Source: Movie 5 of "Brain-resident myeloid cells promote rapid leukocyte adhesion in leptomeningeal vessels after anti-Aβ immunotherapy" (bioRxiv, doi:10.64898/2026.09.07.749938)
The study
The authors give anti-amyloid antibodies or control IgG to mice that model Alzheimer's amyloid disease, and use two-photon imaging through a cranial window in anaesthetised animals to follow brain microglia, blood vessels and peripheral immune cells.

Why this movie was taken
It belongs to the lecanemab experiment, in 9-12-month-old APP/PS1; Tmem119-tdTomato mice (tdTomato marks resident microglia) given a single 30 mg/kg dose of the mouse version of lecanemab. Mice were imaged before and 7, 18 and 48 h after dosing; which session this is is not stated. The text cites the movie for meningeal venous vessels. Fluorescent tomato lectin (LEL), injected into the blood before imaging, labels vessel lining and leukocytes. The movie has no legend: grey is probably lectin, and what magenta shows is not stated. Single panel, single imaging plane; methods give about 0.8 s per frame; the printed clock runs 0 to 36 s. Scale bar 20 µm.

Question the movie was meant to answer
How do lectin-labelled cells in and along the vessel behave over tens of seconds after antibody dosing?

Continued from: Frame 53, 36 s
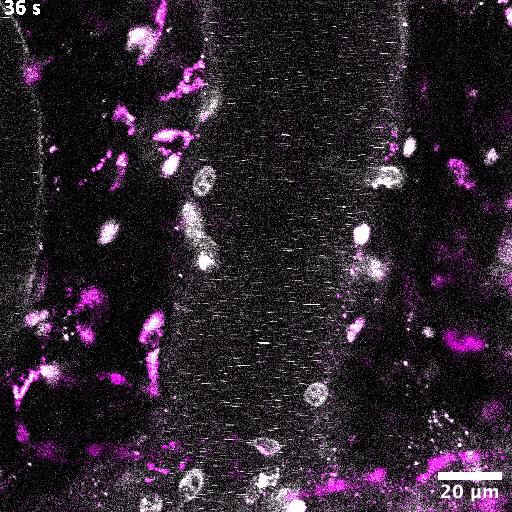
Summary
This meningeal vein carries blood and brings leukocytes into contact with its endothelium, where they probably roll, arrest or crawl. From 0 s, lectin-positive cells sit at both margins while blood streaks past, and rounded cells already move up the vein. Their speeds run from about 3 to 75 µm/s or more (0.70 s per scan, links between scans inferred). The lower part of this range fits unevenly braked selectin rolling; the fastest steps, and cells flattened by motion during the scan, are closer to free near-wall drift. Many seem to enter from a suspected tributary and follow the left margin, in bursts around 0-16, 19-26 and 34-36 s, with a lull at about 17-19 s and sparse traffic from 27 to 33 s. On one stretch of that margin probably four cells slowed to about 3-15 µm/s, two at 6-9 s and two at 21-27 s. At least two slid past a crescent-shaped adherent cell there and left.

The long comparison shows that "held" includes slow crawling. Against a field that drifts by less than 0.1 µm, the crescent-shaped cell moved about 7 µm downstream in 36 s, a steady 11-12 µm/min, and the held cell upstream of it about 3-4 µm, mostly into the lumen. A ring-shaped cell that arrived at the lower edge at 24 s crawled at about 20 µm/min. These rates resemble neutrophil crawling in cremaster venules (about 10 µm/min, PMC4007766). A bright cell on the right margin moved less than 0.2 µm. No cell visibly crossed the wall.

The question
Partly answered. Lectin-labelled cells in one vein show several behaviours over 36 s: rapid passage (15, 25 and 36 s), slow rolling (7-9 and 22-27 s), slow crawling on the left margin and lower edge (compare 0, 15, 28 and 36 s) and near-complete immobility on the right (0 against 36 s). Adhesion therefore coexists with continuing traffic, and extravasation was not seen. Some immobile cells may lie outside the lumen, since one plane does not resolve depth, and one scan per 0.70 s makes many tracks uncertain. The movie cannot attribute any of this to antibody: the session is unstated, and there is no control or pre-dose view here. The cell types are also unidentified.

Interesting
1. One left-margin cell brightens and fills the gap to its upstream neighbour between 0 and 36 s. It could be spreading or crawling against the flow, making contact with that neighbour, or simply coming into the focal plane. Low confidence. Longer z-stacks, with LFA-1 or Mac-1 blockade, would test it.

2. Braking recurs on one left-margin stretch that already holds adherent cells: cells arrive at roughly 60-85 µm/s, slow about tenfold within one scan, and slide past the crescent-shaped cell. Locally high selectin or ICAM-1, disturbed flow below the junction, or capture by the adherent leukocytes could explain it. Moderate confidence that braking recurs, low for cause, as the fast links are inferred. Labelling P-selectin and ICAM-1 in vivo, mapping flow, and blocking P-selectin or PSGL-1 would separate these.

3. Cells carrying both signals travel in the lumen (one followed from 19 to 25 s at about 8-22 µm/s, another at 36 s), while most passing cells carry lectin alone. The second signal is therefore probably not confined to stationary cells outside the vessel. These may be circulating myeloid cells, or autofluorescent. Moderate confidence that they are blood-borne, low for type. Spectral imaging with intravenous Ly6G, Ly6C or CD45 antibodies would identify them.

